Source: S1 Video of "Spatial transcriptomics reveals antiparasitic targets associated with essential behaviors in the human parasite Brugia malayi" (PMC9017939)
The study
The authors map gene expression along the head of adult B. malayi, a filarial worm that causes lymphatic filariasis, and use light sheet and electron microscopy to describe the anatomy of the same region.

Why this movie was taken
The excretory-secretory (ES) pore is hard to find in adult filariae, so live worms were watched by light sheet microscopy. This is an adult male, chosen because in females the nearby vulva could confuse the view. It was stained with DRAQ5, a far-red DNA dye marking nuclei, partially paralysed with 1 mM levamisole and mounted in agarose. Each frame is a maximum intensity projection, one every 10 s; no clock is printed. Contrast is inverted: darker means more dye signal. The large view shows the anterior-most head region, with the head tip at the top; the boxed inset at left is a magnified part of it. Scale bars: inset 10 µm; large view 50 µm in the video caption, but 100 µm in the related figure legend.

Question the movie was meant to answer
Does the dye signal in the living head change over time, and if so where, in a way that could help locate the ES pore?

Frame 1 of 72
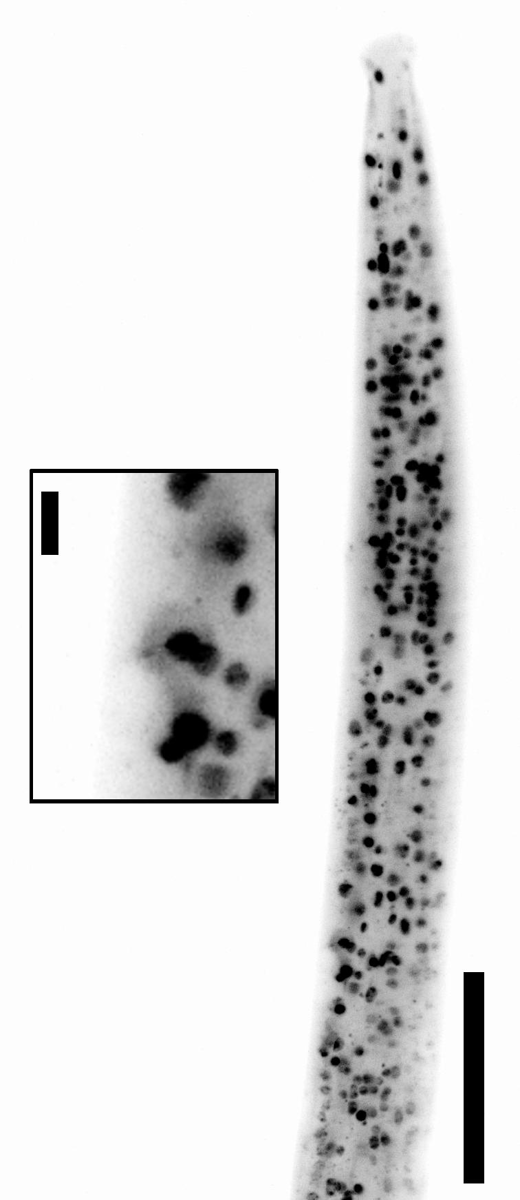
The head of this adult male *Brugia malayi* is a tapered tube: a cuticle over a syncytial hypodermis and longitudinal muscles, surrounding the pharynx and the nerve ring with its ganglia. In nematodes generally, the ES system opens through a small ventral pore, via a cuticle-lined duct fed by an excretory cell. In filariae, material released by this route is thought to help the parasite modulate host immunity.

DRAQ5 marks the nuclei, so the head reads as a map of cell bodies. Only a few lie in the tip, and they become crowded further back before spreading out again. The crowded stretch probably includes neurons around the nerve ring, although projection superimposes tissue layers and DRAQ5 cannot identify cell types. The nucleus-poor rim fits cuticle and thin outer hypodermis.

Levamisole activates muscle acetylcholine receptors, causing the contraction and paralysis that steady the worm. The test is whether dye signal appears or moves somewhere that nuclei cannot explain, such as a duct or an opening to the outside.

At this starting point, the magnified flank shows compact nuclei and a faint haze reaching from one nuclear pair toward the body surface. It could be dye near an ES duct, or stained cytoplasm or out-of-focus light. One frame shows neither flow nor release, so the pore remains unidentified.

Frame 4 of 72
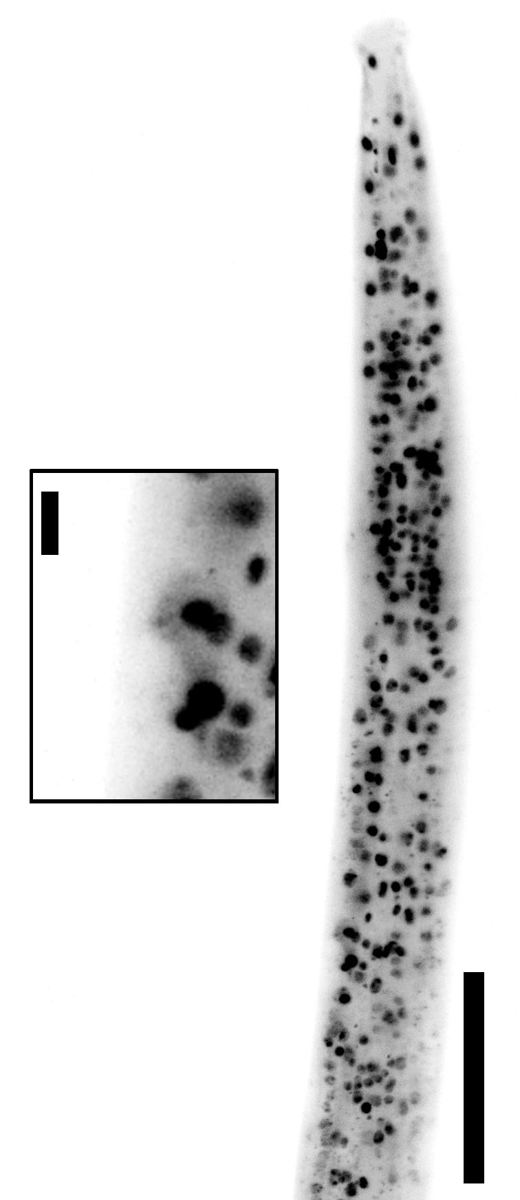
The worm's head is still moving slightly under partial paralysis, but no dye is being released. Over about 30 s the tissue slides forward, partly returns, then advances again, about 5 µm overall by the inset's scale. The tip swings slightly one way while the region behind it shifts the other, which suggests a gentle bend rather than the whole mount drifting. Levamisole-treated body-wall muscle probably retains some activity, though settling in the agarose could contribute.

The nuclei keep their arrangement as they move, so these are the same cells carried along with the body wall. The faint haze beside the nuclear pair travels with them and keeps its reach toward the surface. It therefore looks like a stable feature of that tissue, either weakly stained cytoplasm or duct, or blur from the bright nuclei. Nothing dark gathers at the cuticle or appears outside it, so the pore still cannot be placed.

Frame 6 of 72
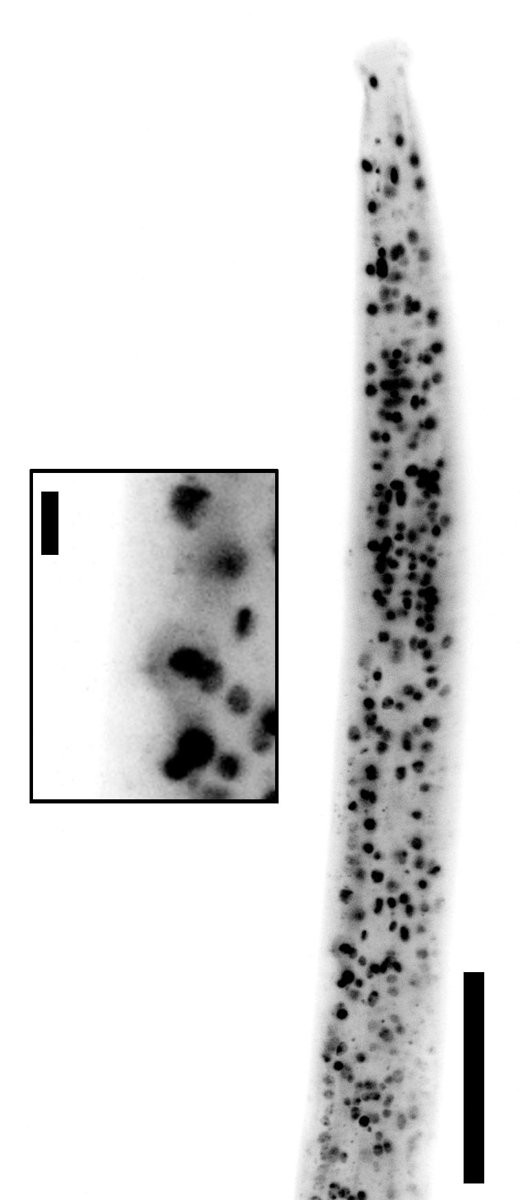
The worm has pulled its head back without releasing any dye. Over the first 10 s the tissue barely moves, with only a slight sideways bend. During the next 10 s the nuclei beside the body surface move about 8 µm toward the tail by the inset's scale, more than reversing the earlier advance. Nuclei at the tip move further than those at the rear of the view, so the head has probably shortened by about 0.5%. Residual contraction of the longitudinal muscles would do this, though a tilt out of the imaging plane could look similar.

The dark nucleus now at the top of the inset was carried in by this retraction, so it is not new signal. The haze beside the nuclear pair keeps its shape and strength despite the movement, so this twitch did not visibly expel dye. A faint speck at the cuticle near the crowded nuclei also travels with the body unchanged. It could be attached debris or a surface feature, and does not identify the pore.

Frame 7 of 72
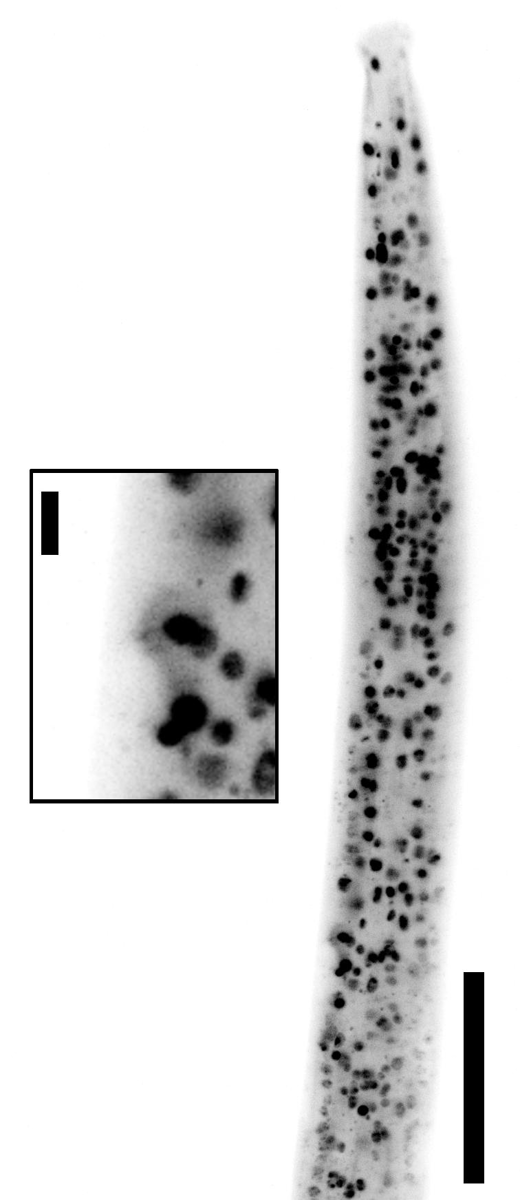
The worm's head is lengthening again, undoing most of the previous retraction, and still no dye is being released. In 10 s the nuclei beside the body surface move about 5 µm toward the tip by the inset's scale. Nuclei at the tip advance roughly one and a half times as far as those at the rear of the view, so the head stretches by about 0.6%, slightly more than it lost before. Relaxation of the longitudinal muscles against the elastic cuticle and pressurised body cavity would explain this recoil, although a tilt back into the imaging plane still could too.

The haze beside the nuclear pair keeps nearly the same reach toward the surface through both shortening and recoil, so neither visibly pumps dye along it. A faint dot now shows just ahead of the pair. It could be a dye-bearing granule, or something brought into focus by the movement, and one frame cannot link it to the ES duct.

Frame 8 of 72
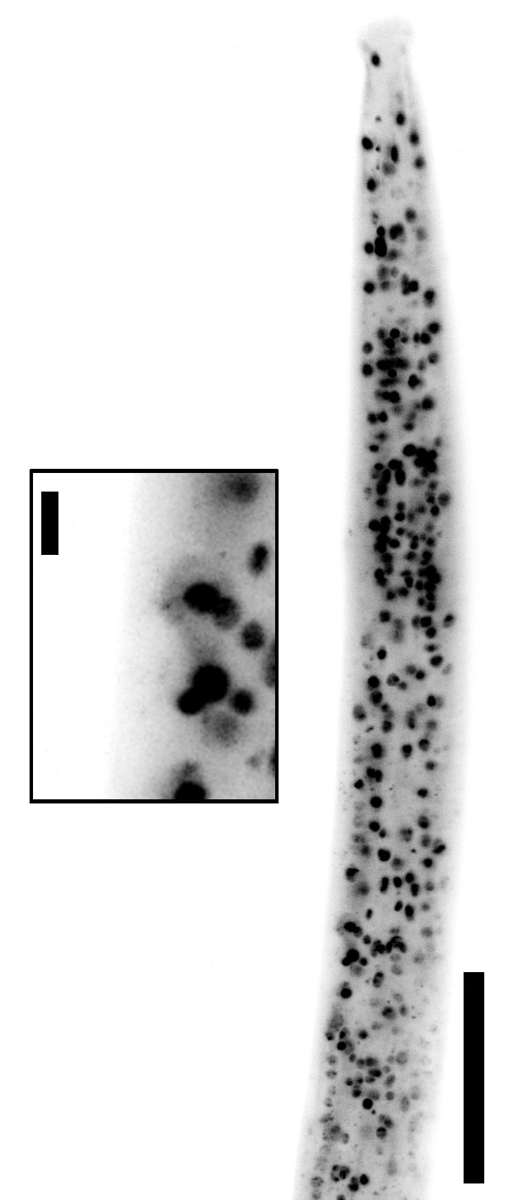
The worm is still creeping forward, but its head is now bending rather than simply recoiling, and no dye is being released. The nuclei beside the body surface advance about another 5 µm in 10 s and swing about 3 µm sideways together with the cuticle. Nuclei further back also shift sideways while the tip hardly does, and the tip now advances less than the tissue behind it, so the lengthening has ended. Uneven residual activity of the body-wall muscles would probably produce this. One diffuse nucleus shifts relative to its sharper neighbours, hinting at a slight roll or shear between tissue layers.

The faint dot ahead of the nuclear pair persists, though weaker, and travels with the pair, which favours a small tissue-bound structure over moving secretion. The haze keeps its reach; its surface-side end looks a little more granular, but this could be a focus change. Nothing appears outside the cuticle, so the pore remains unplaced.

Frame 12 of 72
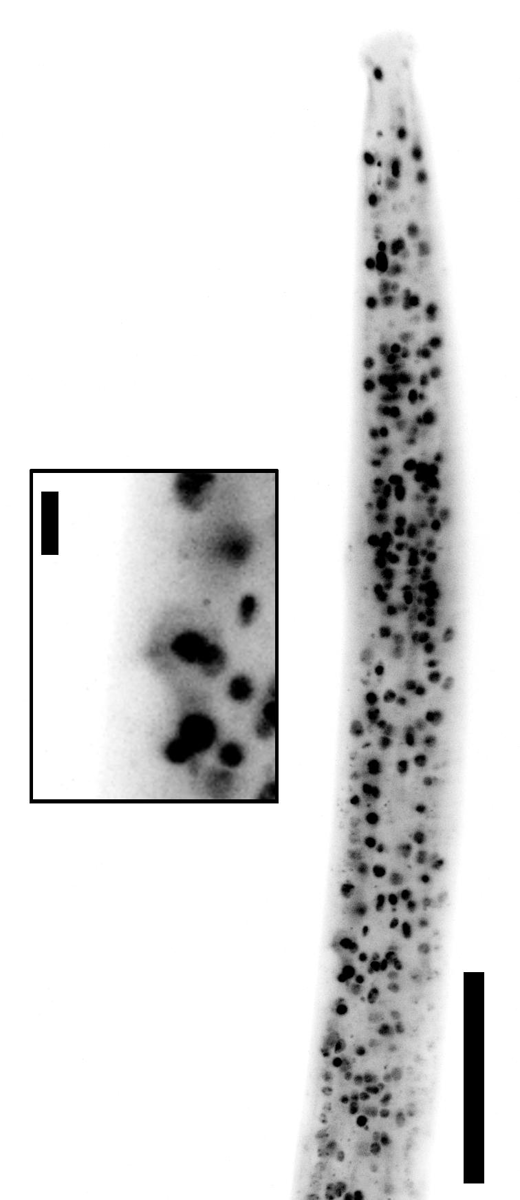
The worm releases or moves dye deep inside its head for the first time, at a place well ahead of the inset. Over the second 10 s a compact dark body about 17 µm long appears among the rear crowded nuclei, near the midline and roughly 0.25 mm behind the tip. Ten seconds later it has stretched tailward into a granular streak more than 50 µm long, then it begins to pale. Neighbouring nuclei stay sharp, so blur from tissue movement is unlikely. The lengthwise course would suit dye carried along the pharynx lumen or another internal channel; a leaking cell is an alternative, and projection hides the depth.

Meanwhile the head draws back in steps with little shortening. The inset nuclei pause for 10 s, then move about 8 µm toward the tail, mostly in two pulls. Nuclei at the tip and rear retreat by similar amounts while swinging slightly in opposite directions, so muscle further back is probably moving the head as a unit.

The haze keeps its association with the nuclear pair, and the dot ahead of the pair still travels with it. No signal reaches the outside, and the pore remains unplaced.

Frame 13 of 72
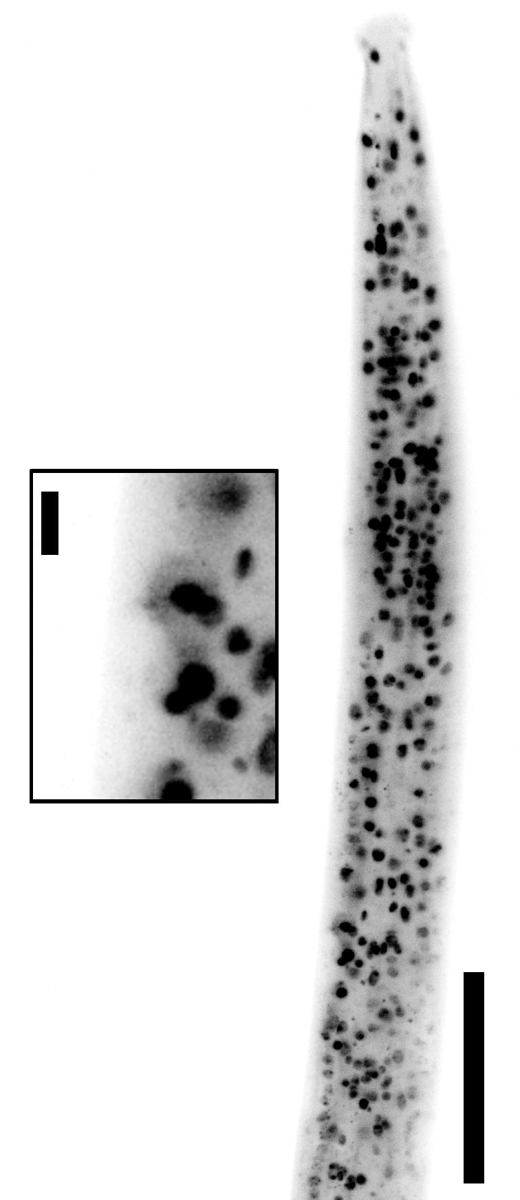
The worm pushes its head forward again, recovering in about 10 s what it lost in the earlier stepwise retraction, and no new dye is released. The nuclei beside the body surface advance about 8 µm by the inset's scale. Nuclei at the tip and the rear of the view advance almost equally, so the head is being carried as a unit with little stretch. The drive probably lies further back, in residual body-wall muscle activity or elastic recoil, with a slight bend.

The haze keeps its shape and reach toward the surface through this fast move, so displacement alone does not empty or fill it. The dot ahead of the nuclear pair is now barely visible; it may have left focus, and nothing shows it travelling toward the cuticle.

The deep streak near the midline pales by roughly a quarter along its whole length but keeps its tailward reach. It moves with the head, so it is dye thinning in place after its first rapid spread, either in a channel or in nearby tissue. The pore remains unplaced.

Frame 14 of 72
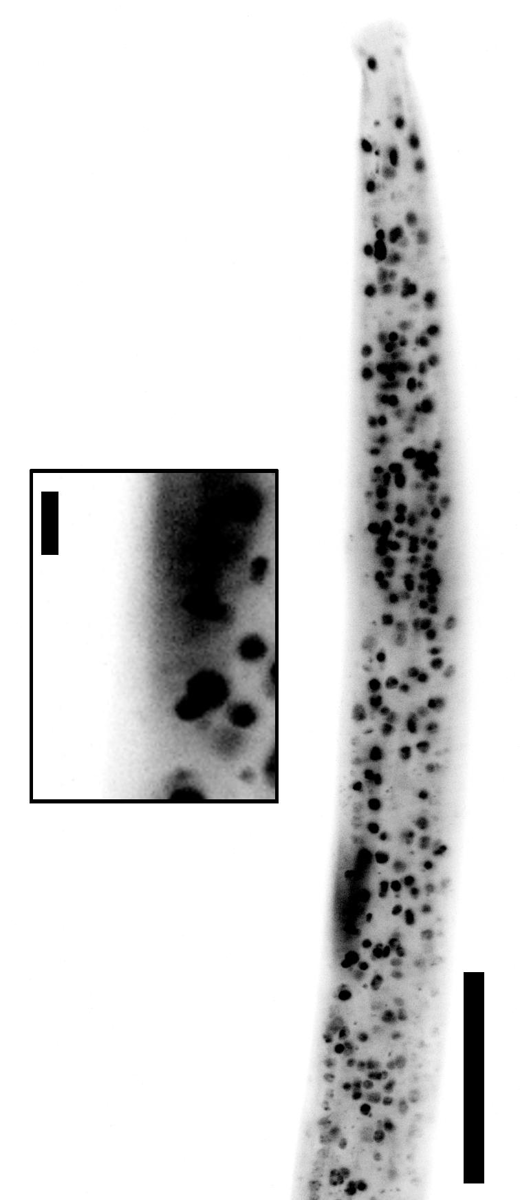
The worm abruptly floods one patch of its flank with dye, a much larger event than the earlier deep streak. Within 10 s a dense cloud forms around and ahead of the nuclear pair with the haze. It runs lengthwise for about 50–65 µm, reaching some 40 µm ahead of the pair but only about 10 µm behind it, and fades before the body surface. Nuclei further back and elsewhere stay sharp and about as dark, so a focus shift or general staining change is unlikely.

A plausible explanation is dye-bearing fluid entering, or escaping from, an ES duct or cell, making this the leading candidate region for the pore. Dye redistributing from a damaged cell is an alternative, especially as dye appeared at a second, unrelated place shortly before. Projection cannot show whether the cloud lies inside the tissue or on the surface facing the viewer. No plume extends beyond the cuticle in profile. The tip retreats about 3 µm, more than the rear, so mild shortening coincides with the event; pressure may have driven it, but that is a guess.

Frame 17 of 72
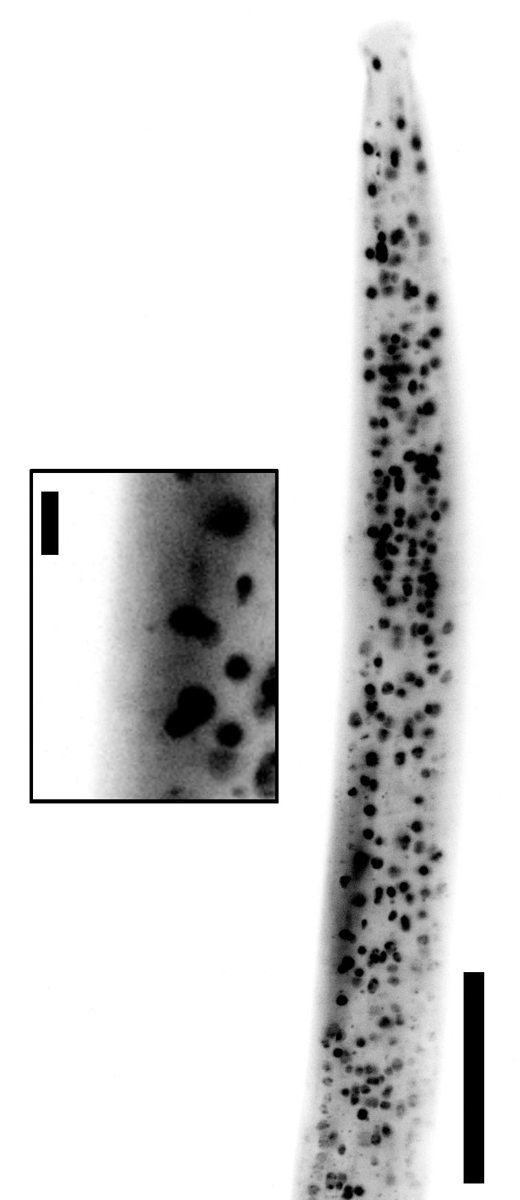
The worm's dye cloud is spreading along the flank rather than leaving it. Over 30 s the densest part loses about a third of its excess signal in steady steps, while the stained stretch doubles from about 65 to 130 µm, toward both head and tail. It also reaches the thin rim at the body surface. Excess signal summed over the flank does not fall, so this looks like one release followed by redistribution, although a maximum projection cannot measure the true amount.

The nuclei it masked re-emerge in the same arrangement, so none visibly burst to supply it; leakage from a damaged cell's cytoplasm remains possible. A previously pale, blurred nucleus ahead of the pair has turned very dark and stays so. It probably took up dye from the cloud, which would mean that some of the dye is free to bind DNA. The spread is far slower than expected for a small dye in open water, so tissue barriers or binding probably hinder it.

The last dense signal is a narrow lengthwise streak just ahead of the nuclear pair, perhaps dye left in or near an ES duct. No plume shows in profile, so release outside is unproven.

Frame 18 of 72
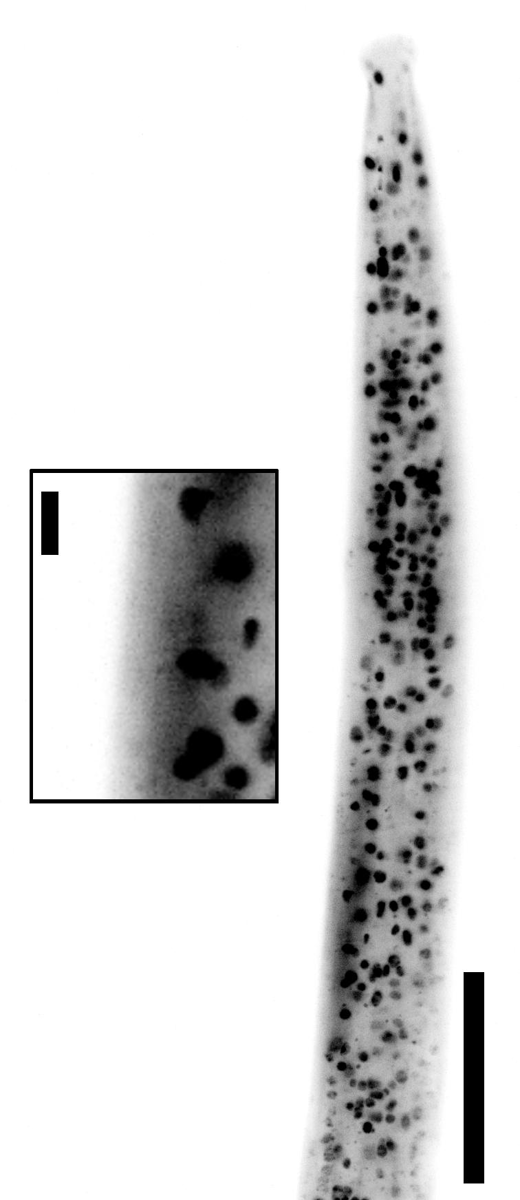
The worm draws its head back without releasing a second pulse of dye, while the earlier cloud goes on spreading. In 10 s the flank nuclei move about 7 µm toward the tail by the inset's scale. Nuclei at the tip and further back retreat almost equally, so muscle activity or recoil behind this region is probably pulling the head as a unit. This retraction is larger than the one that accompanied the cloud, so backward movement alone does not expel dye; local pressure or a duct opening could still matter.

The streak just ahead of the nuclear pair shrinks to a faint, blurred smudge that travels with the tissue. The wider flank haze hardly pales in this step and reaches further toward the head, so dye is moving along the flank rather than being cleared. This fits residual dye in or beside a duct thinning into surrounding tissue, although defocus could add to the blur. The region remains the best pore candidate, but no opening or external plume is visible.

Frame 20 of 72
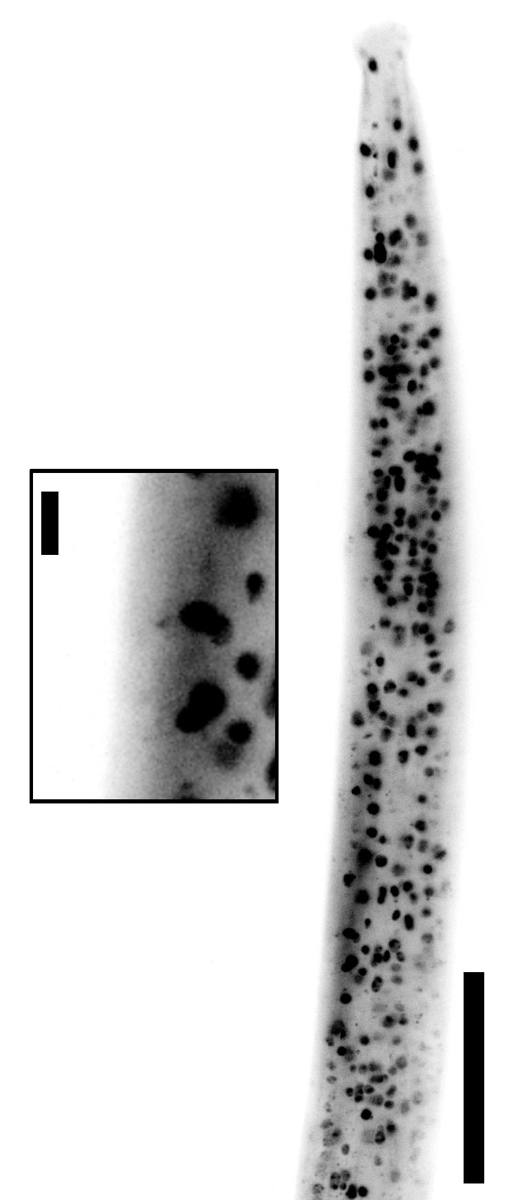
The worm is pushing its head forward again, and the pulsed dye keeps thinning by spreading, with no second release. The flank nuclei advance about 5 µm in the first 10 s, then about 2–3 µm more by the inset's scale, undoing the last retraction. Nuclei at the tip and further back advance almost equally, with a slight bend, so recoil or muscle activity behind this region probably carries the head as a unit.

The smudge ahead of the nuclear pair thins to a faint lengthwise trace that still moves with the tissue, which fits residual dye held in or beside a duct, or in nearby tissue. The haze at the densest part of the flank pales by about a quarter, but the signal summed along the flank stays level. As the haze thins, a small granular spur shows at the pair's surface-facing side, where the original haze lay. It is probably that structure unmasked, possibly part of the duct, but it does not visibly reach an opening. The diffuse nucleus behind the pair was carried into the inset. Spreading without a new peak gives no sign of ongoing leakage, but cannot exclude a slow one.

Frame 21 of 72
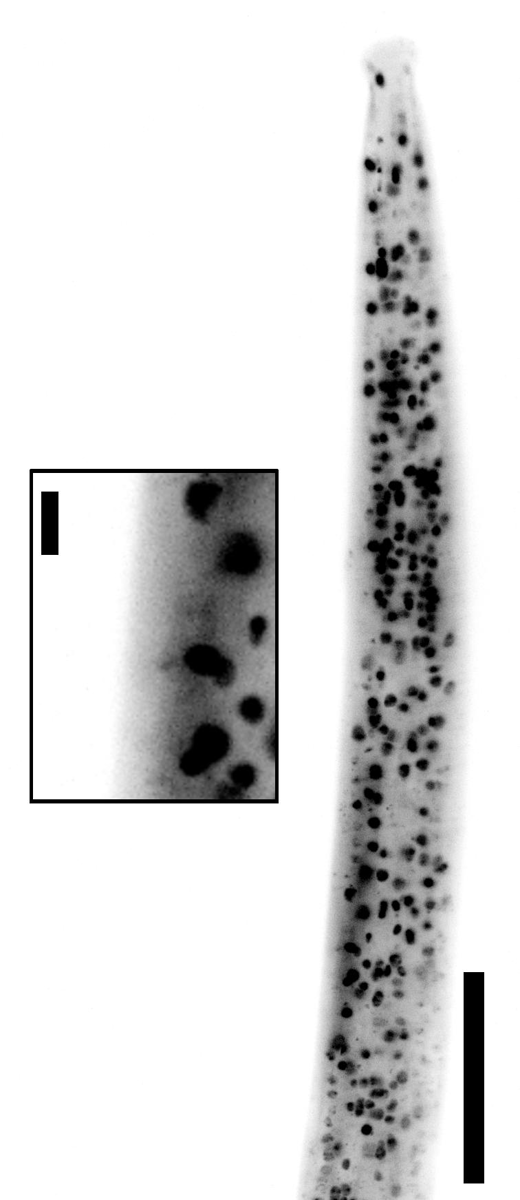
The worm draws its head back again without releasing dye, undoing most of the recent advance. In 10 s the flank nuclei move about 7 µm toward the tail by the inset's scale. Nuclei at the tip retreat only slightly further than those at the rear and swing a few micrometres sideways, so the head shortens little and probably bends slightly as residual muscle activity or recoil further back pulls it. This is now the second such retraction since the cloud without another pulse, so the dye event is not simply tied to these movements.

The lengthwise trace ahead of the nuclear pair loses its narrow core and becomes a broad, faint haze travelling with the tissue. This fits residual dye thinning within or beside a duct, though a small focus change could also soften it. The granular spur keeps its place at the pair's surface-facing side, so it is probably attached tissue or duct, not moving secretion. It still reaches no visible opening.

